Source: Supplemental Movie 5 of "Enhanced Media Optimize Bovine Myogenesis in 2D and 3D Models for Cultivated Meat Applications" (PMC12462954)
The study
The authors grow myoblasts from cow muscles and compare a conventional low-serum differentiation medium with media containing small molecules, in flat cultures and in 3D tissue-engineered muscle rings.

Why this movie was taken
It is one of three ring movies, one per medium. Myoblasts from masseter muscle (MM) were cast in a fibrinogen, thrombin and Matrigel gel in a mold, moved after a day to a printed silicone scaffold, then switched to differentiation medium. Here the medium is iFRhi: serum, serum replacement and bFGF plus 20 µM Forskolin (cAMP agonist) and 20 µM RepSox (TGF-β receptor inhibitor). Rings were filmed on day 4 or 5 of differentiation; the day of this clip is not stated. Single greyscale view on an inverted microscope, no fluorescent marker. The paper gives 10–25 frames per second for such recordings; this clip's exact rate and scale are not given.

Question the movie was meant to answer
Does the ring tissue move during the recording or stay still, and if it moves, where and with what timing?

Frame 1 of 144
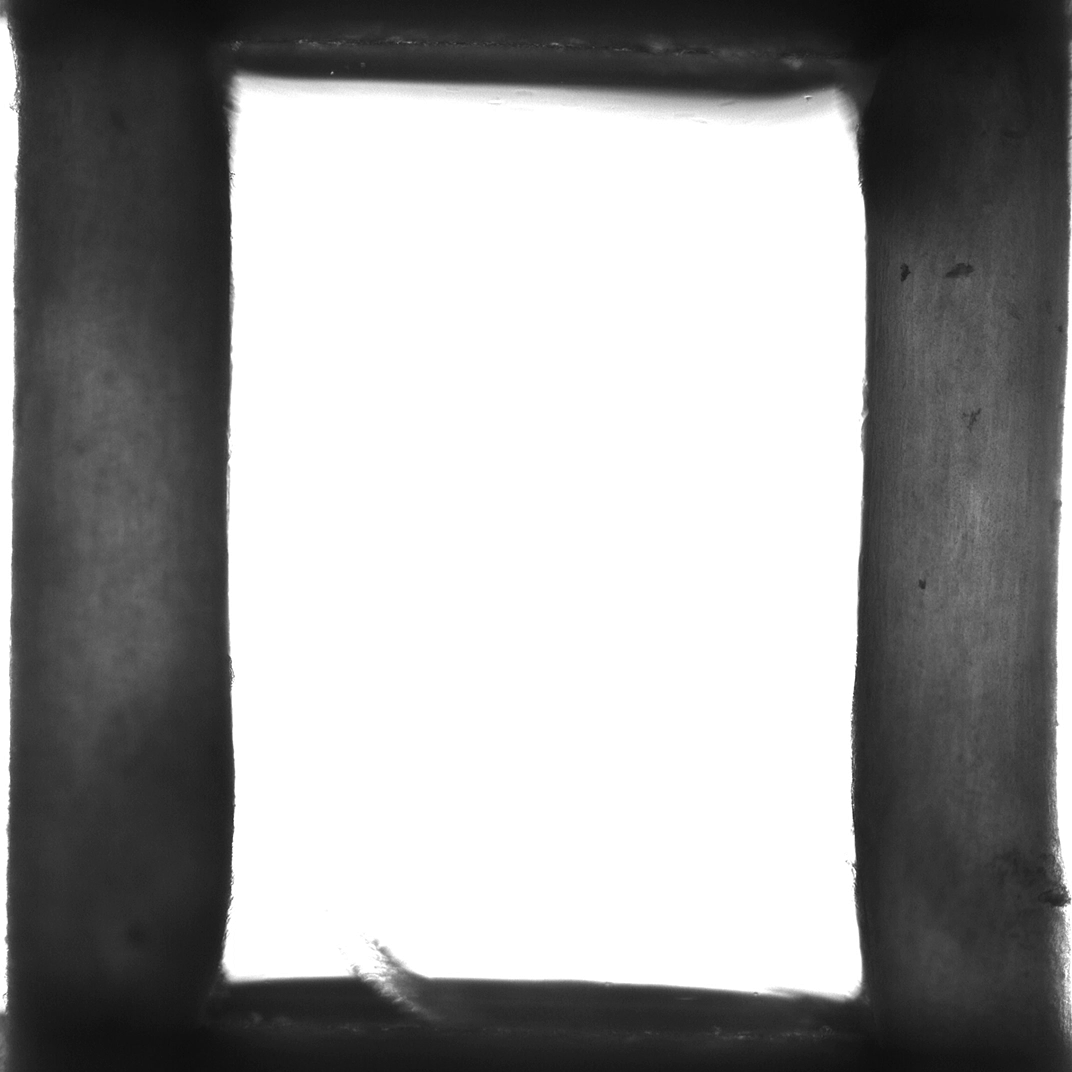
Two arms of an engineered muscle ring are held in tension across a scaffold, with the horizontal bars joining them probably being its silicone supports. In such constructs, myoblasts pull on the fibrin-Matrigel and compact it; the fixed supports resist, and the resulting tension lines the cells up along the arm, where they fuse into multinucleated myotubes. The medium should favour this: RepSox blocks TGF-β receptor signalling, which restrains myoblast fusion and differentiation, while Forskolin raises cAMP, which can promote the myogenic programme through PKA and CREB.

The ring now looks compacted and under load: both arms are dense enough to block much of the light, and their borders run nearly straight between the supports. Fine lengthwise streaks in the better-focused arm fit aligned cells or myotubes, although neither fusion nor sarcomeres can be resolved here.

The movie tests whether this tissue has gone further and become contractile. Steady actomyosin tension would leave the arms still, whereas myotubes with working sarcomeres and calcium release could twitch, even without a described stimulus. A single frame cannot separate these. The dark flecks on the arm and the rough clump at its outer margin, perhaps cell debris, offer natural markers for tissue displacement.

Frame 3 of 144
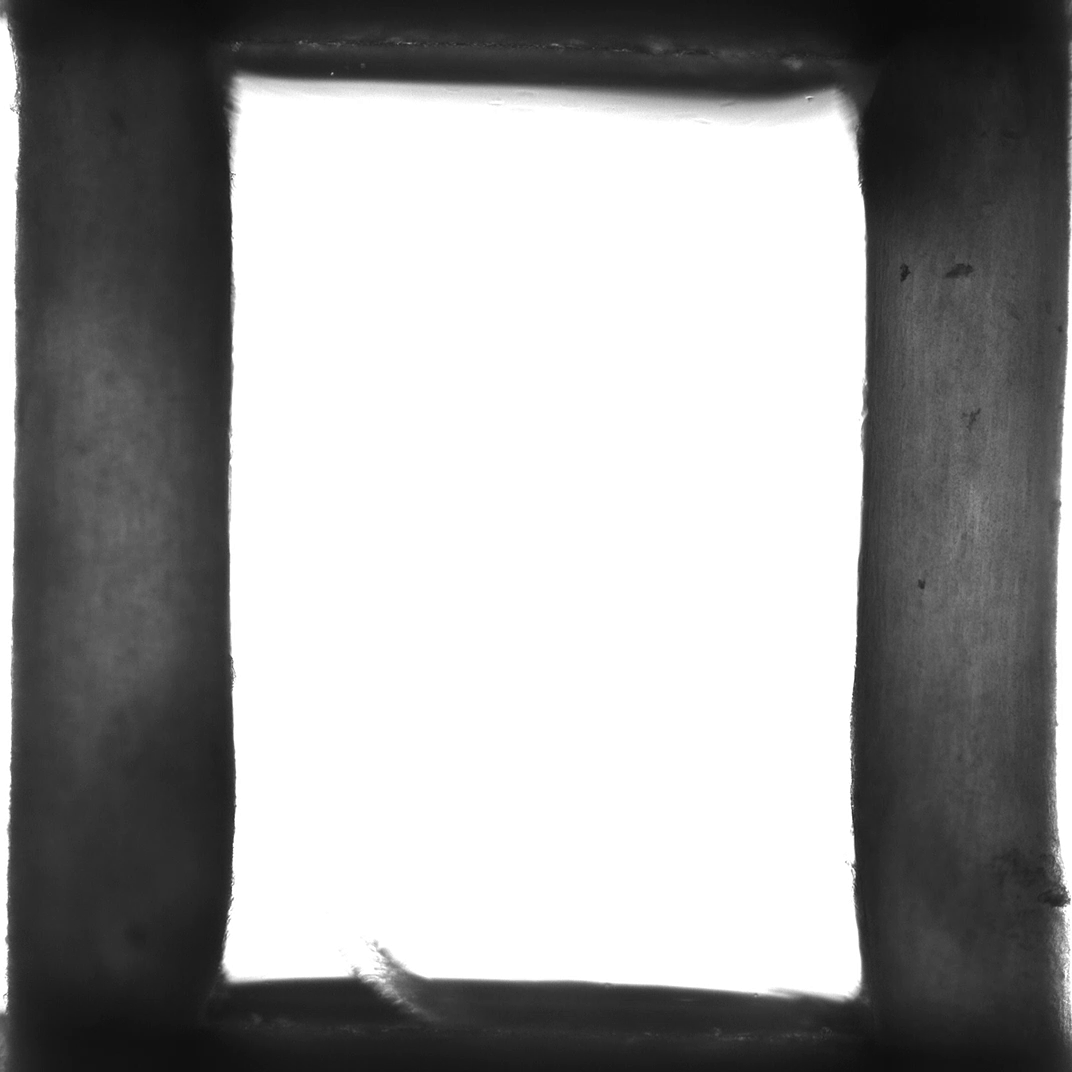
The ring relaxes from one shortening and starts another within these three frames, so it is already contractile. Between frames 1 and 2 the two supports spread apart a little. In frame 3 the support nearest the paired flecks is pulled back toward the far support, carrying the flecks with it, and the out-of-focus arm bows inward at mid-length by about 1% of its width without narrowing. The clump on the sharper arm drifts inward overall, because that arm is easing back from a slight outward bend.

If the file keeps the paper's recording rate, this takes about 0.08-0.2 s. Gel compaction and cell migration are far too slow for that. A twitch fits: calcium release lets myosin pull on actin in many myotubes, the arms shorten, and the elastic silicone gives way. The inward bow would then belong to the start of the pull. A jolt to the dish should shift both supports the same way; the far support has not yet joined in frame 3, so its response is the next test.

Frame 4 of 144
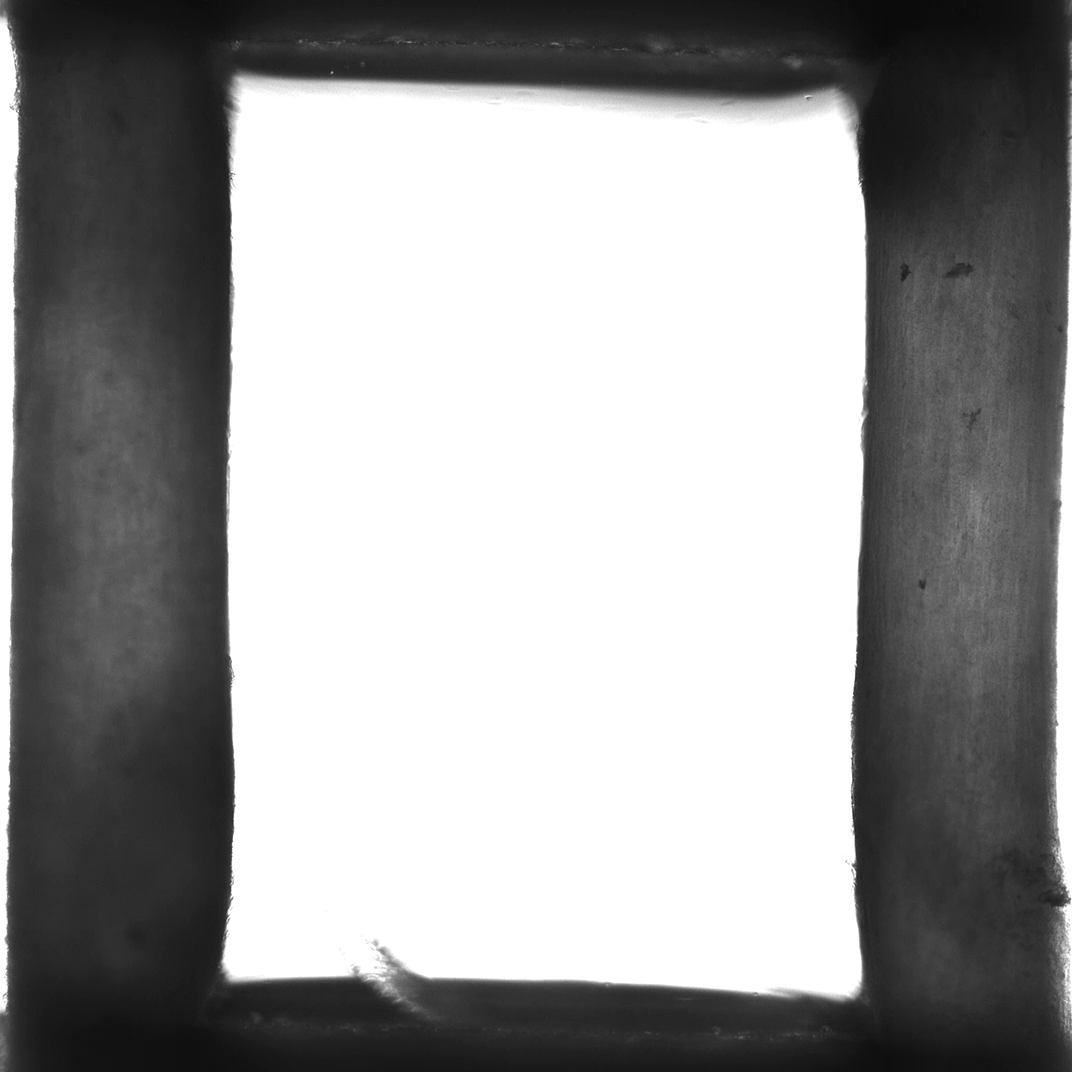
The twitch reaches the far support, which is now pulled toward the near one, while the near support has given back about half of its movement. The two supports have moved toward each other, so the ring really has shortened along its arms, by roughly 0.2% of the span. Stage motion or a shared jolt would not bring them together.

The out-of-focus arm springs back outward from its bow, with margins and mottling moving together and no clear narrowing. It does so while the ring is still short, so the inward bow marks the first, fast part of the pull and its return is not yet relaxation. The sharper arm meanwhile bends slightly outward at mid-length, carrying its clump, so the arms respond differently.

The far support's one-frame lag may reflect the image being read row by row as much as a delay in the tissue. Calcium-triggered shortening of many myotubes pulling on both silicone bars is the simplest cause, though calcium itself is not imaged.

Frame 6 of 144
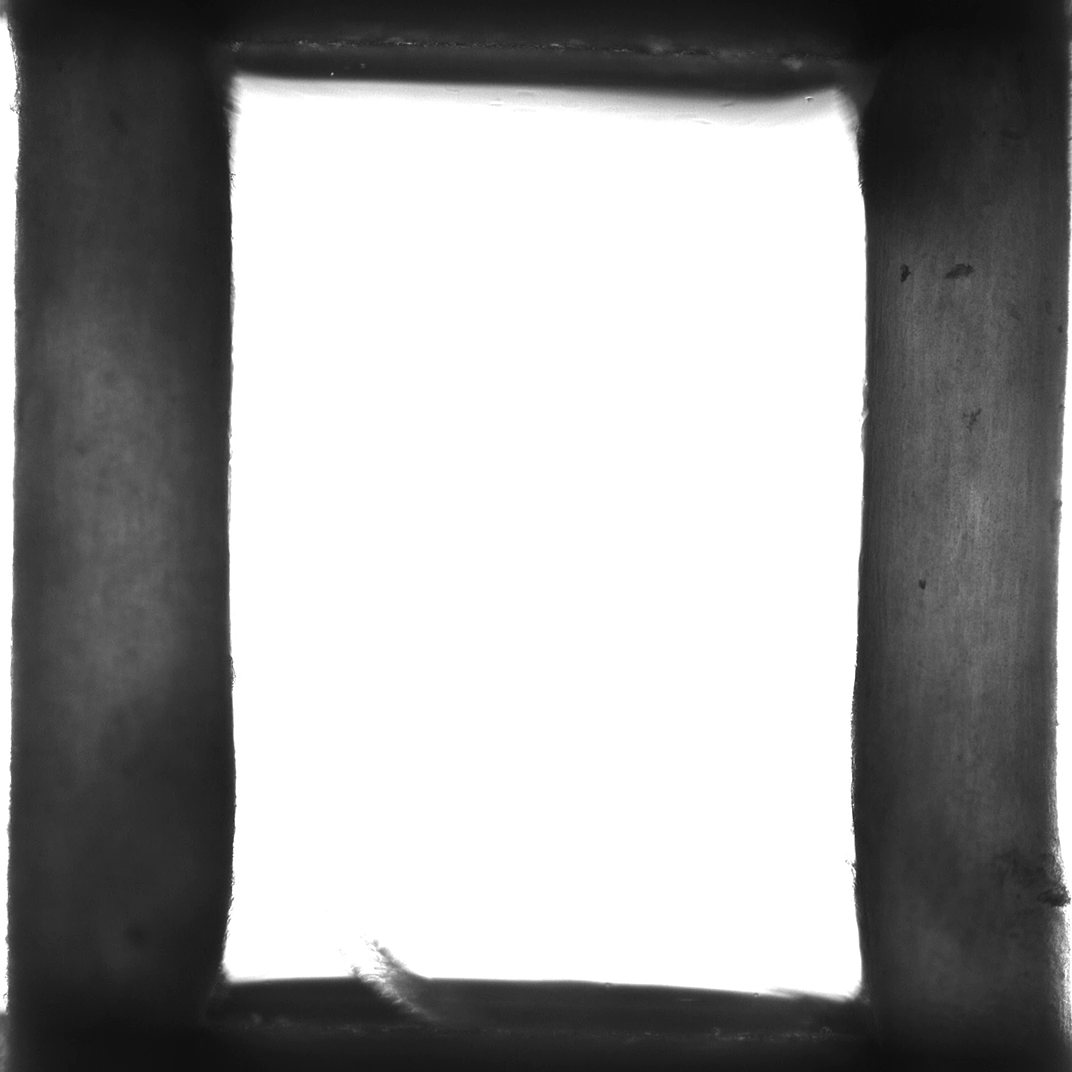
The ring relaxes and then twitches again. By frame 5 both supports have moved most of the way apart; in frame 6 the near support is pulled in as strongly as before, the paired flecks travel with it, and the out-of-focus arm bows inward once more. The sharper arm bends slightly outward at the same time.

The two starts are three frames apart, about 0.12-0.3 s at the paper's rates. That is quick for young muscle, and it leaves little time for the sarcoplasmic reticulum to take calcium back up, which fits relaxation being large but not clearly complete in frame 5. Elastic ringing after one pull should shrink with each swing. This second stroke is about as large as the first, so the tissue is being driven again, probably by a new round of action potentials and calcium release in many myotubes.

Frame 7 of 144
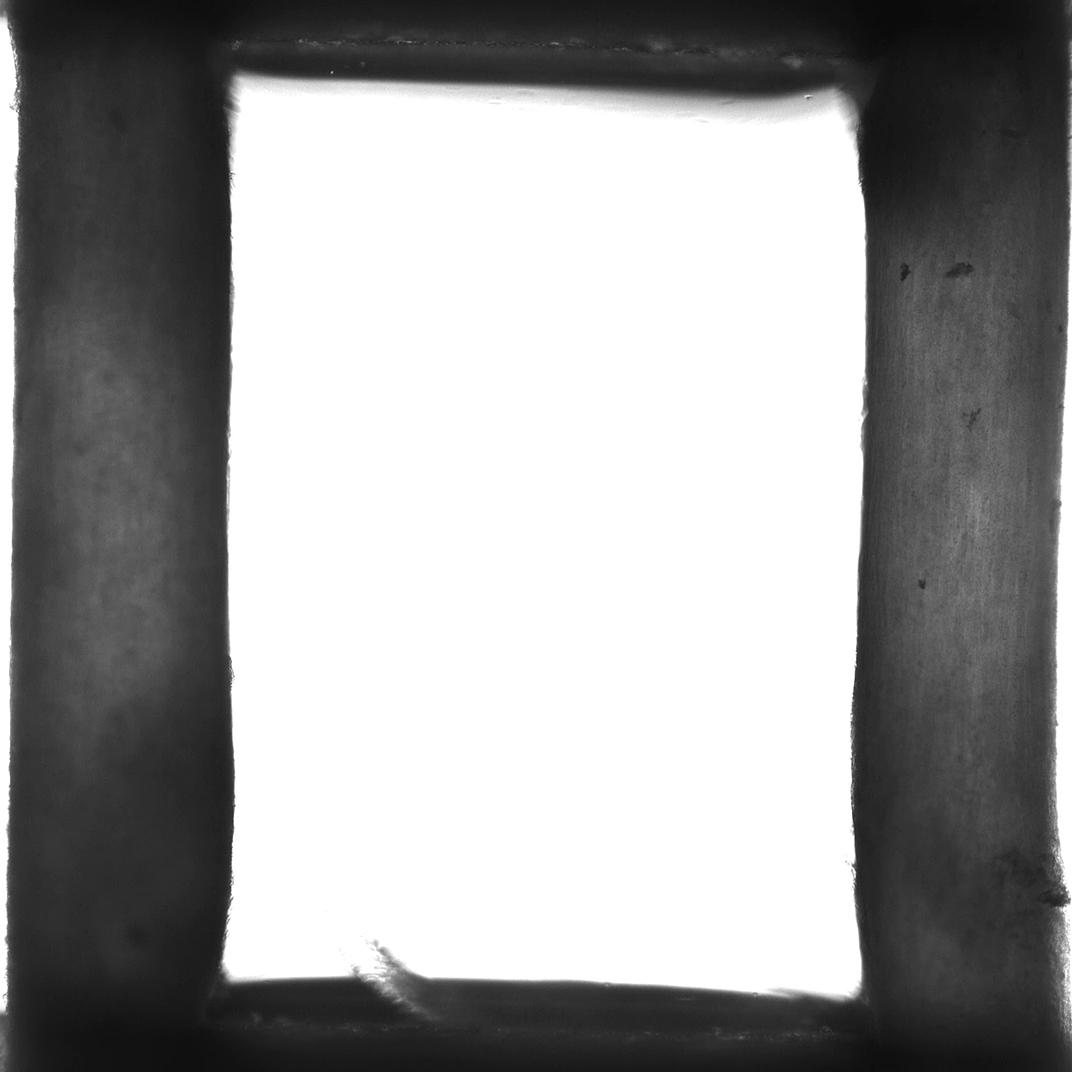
The out-of-focus arm loses its bow while the ring is still shortened, repeating the order seen at frame 4. The near support and paired flecks move back by more than half, and the far support is now the one pulled inward. The arm's margins and mottling return outward together with no clear change in width.

The repeat shows a stereotyped sequence: a fast pull that bows one arm, shortening along the ring, then recoil. Starts three frames apart mean roughly 3-8 twitches per second if the recording rate is kept. Engineered skeletal muscle often relaxes incompletely at the upper end of that range, because calcium reuptake and cross-bridge detachment lag. The supports closing on each other favours myotube contraction over passive sway of one arm. Two twitches do not yet establish a steady rhythm.

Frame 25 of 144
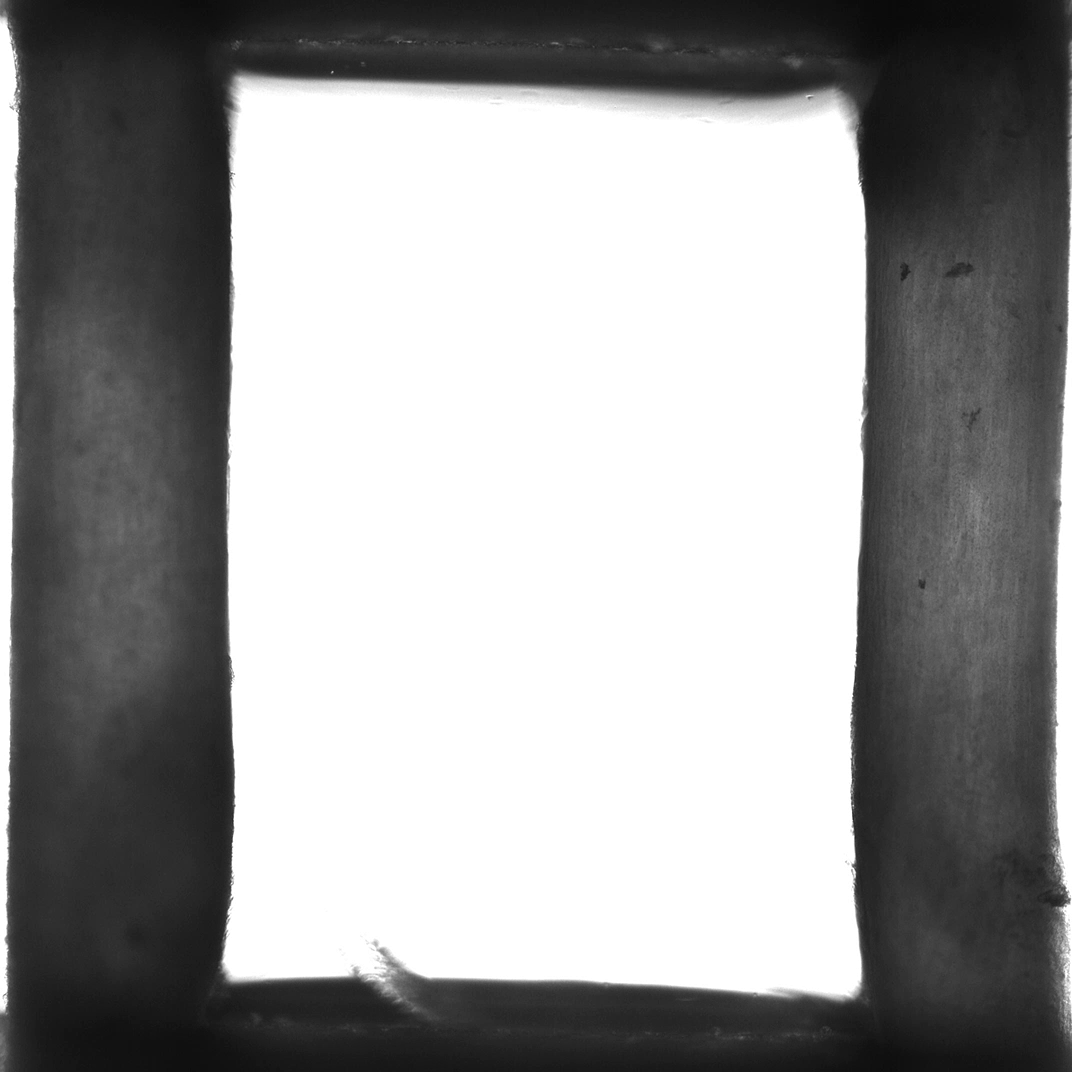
The ring finishes its twitch, rests, and then starts a new bout. The supports spread back to a steady position by about frame 13, quickly at first and then more slowly, and neither arm moves detectably until frame 21. In frame 22 both supports are pulled toward each other again, by about 0.3% of the span; frame 24 brings another twitch with an inward bow of the out-of-focus arm, and frame 25 catches it relaxing.

If the recording rate is kept, the still period lasts about 0.4-0.8 s. Vibration of the scaffold would not stop and restart at nearly full size, whereas spontaneously active myotubes often fire in bursts: in cultured rat myotubes, action potentials come in bursts shared by many cells, probably through electrical coupling or branching (PMC5095645). Here the pause probably means that membranes stay below threshold and calcium stays low. The twitches at 22 and 24 are only two frames apart, so spacing varies and the ring is not keeping a fixed beat.

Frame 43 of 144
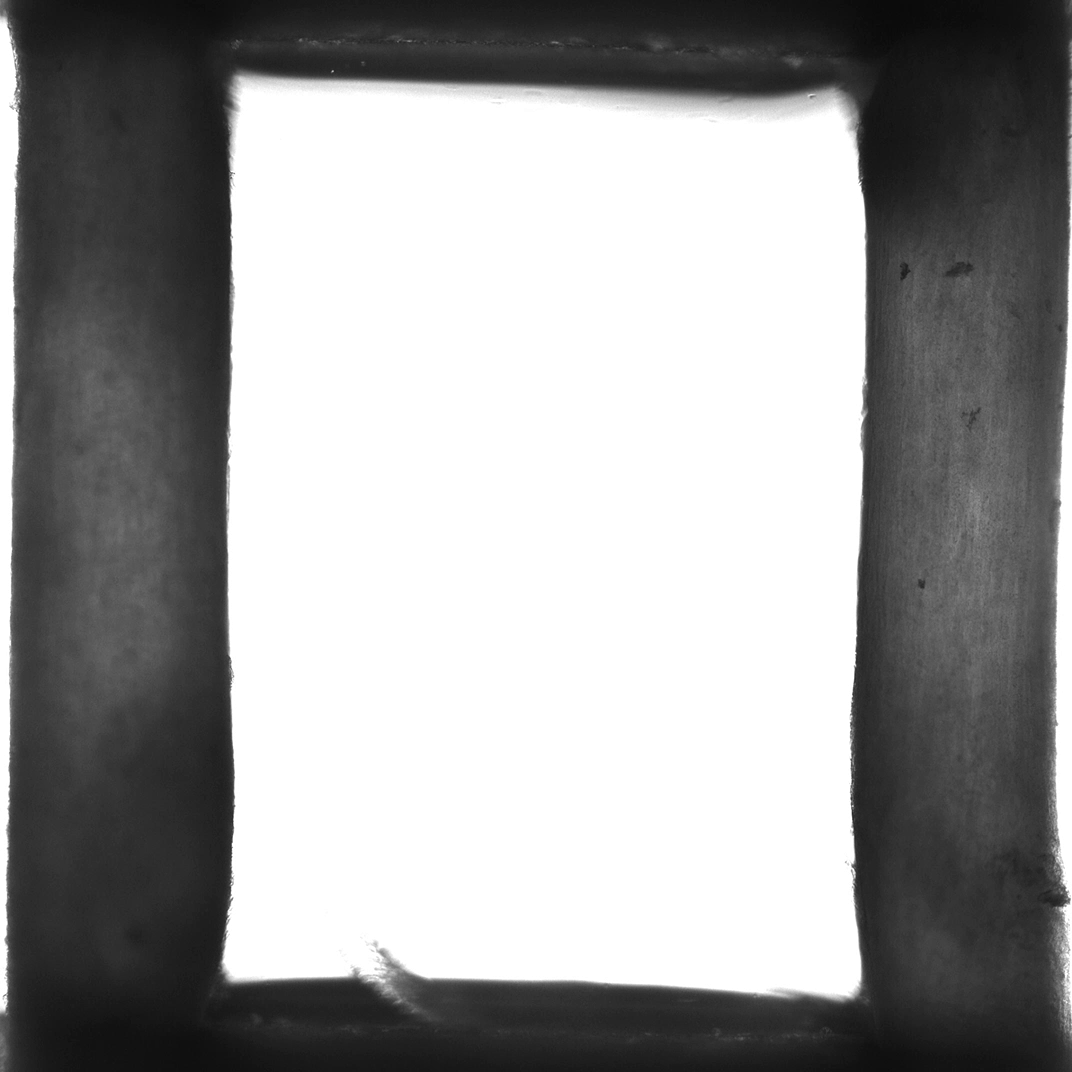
The bout weakens and stops. The ring makes one more full twitch at frames 26-27, then smaller ones at about frames 29, 34-35 and 38, each pulling the supports together by half or less of the earlier amount. From about frame 40 the supports settle back, and by frame 43 the tissue is at rest.

The weak twitch at frame 34 shows the arms acting separately: the sharper arm bows inward by about half a percent of its width while the out-of-focus arm stays still. The larger twitches bow the out-of-focus arm instead. Myotubes in each arm can therefore probably fire on their own, and the smaller twitches may recruit fewer of them. Falling recruitment could come from membranes becoming less excitable after repeated firing, or from less calcium released each time; the movie cannot say which. A few frames repeat in this stretch, so the exact spacing, and perhaps the peak of a small twitch, is uncertain.

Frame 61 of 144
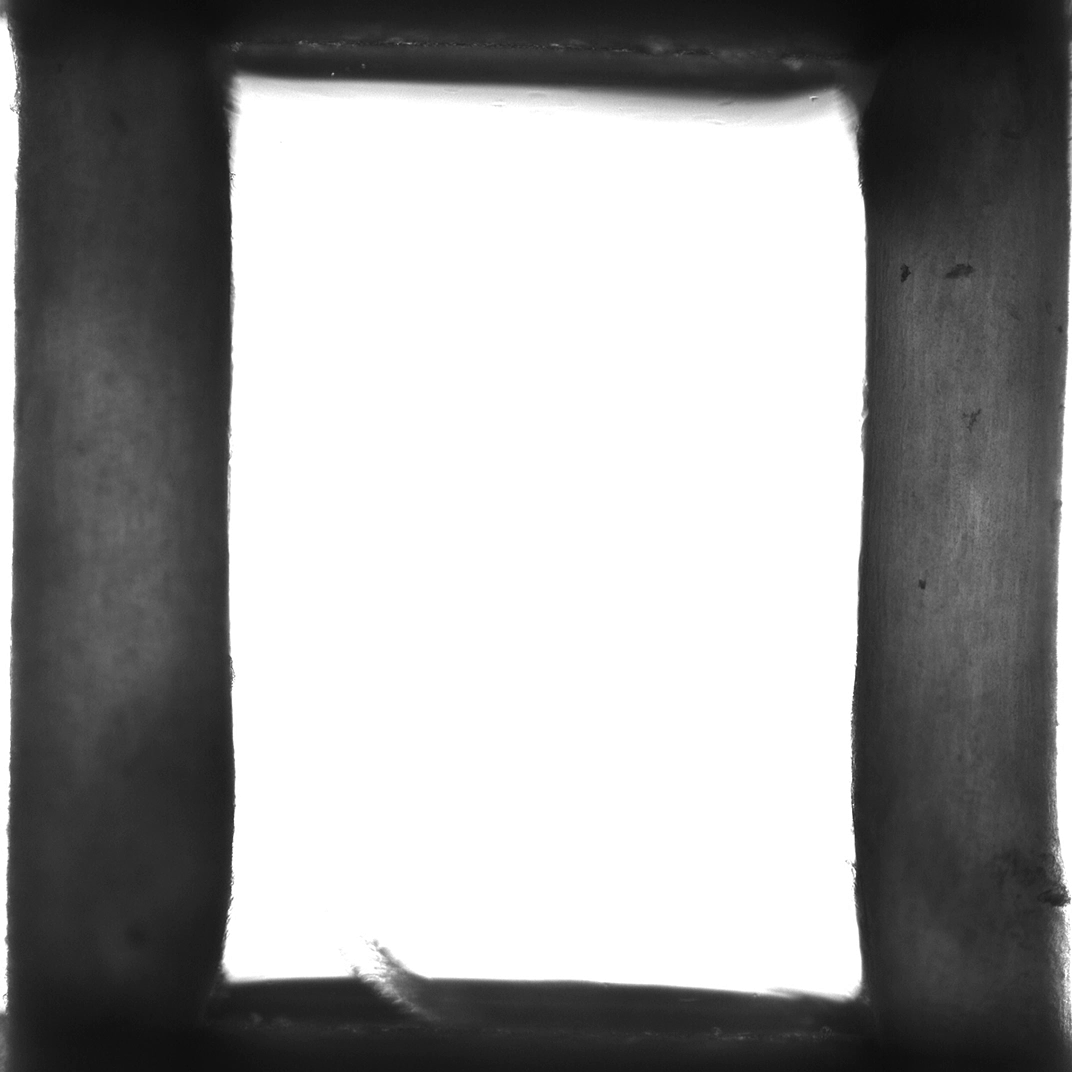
The ring wakes again after a rest and reaches frame 61 near the peak of a twitch. It stays still until frame 51, then shortens at frames 52, 55-56, 59 and 61, each time pulling the two supports together by about 0.3% of the span and relaxing in between. The out-of-focus arm bows inward in several of these, most at 61.

The shortening is shared along the sharper arm, not confined to the support. At frame 61 the paired flecks have moved toward the lowest fleck, closing that stretch by about 0.4%. Tissue between two marks far from the silicone is therefore shorter, which a scaffold flexing by itself toward the tissue could also do only if the arm were slack; both supports closing together makes muscle the likelier driver.

The twitches return at full size within one frame after about 12 quiet frames. That fits a burst in which many myotubes fire almost together, as if recovered, rather than a slow build-up of tension.

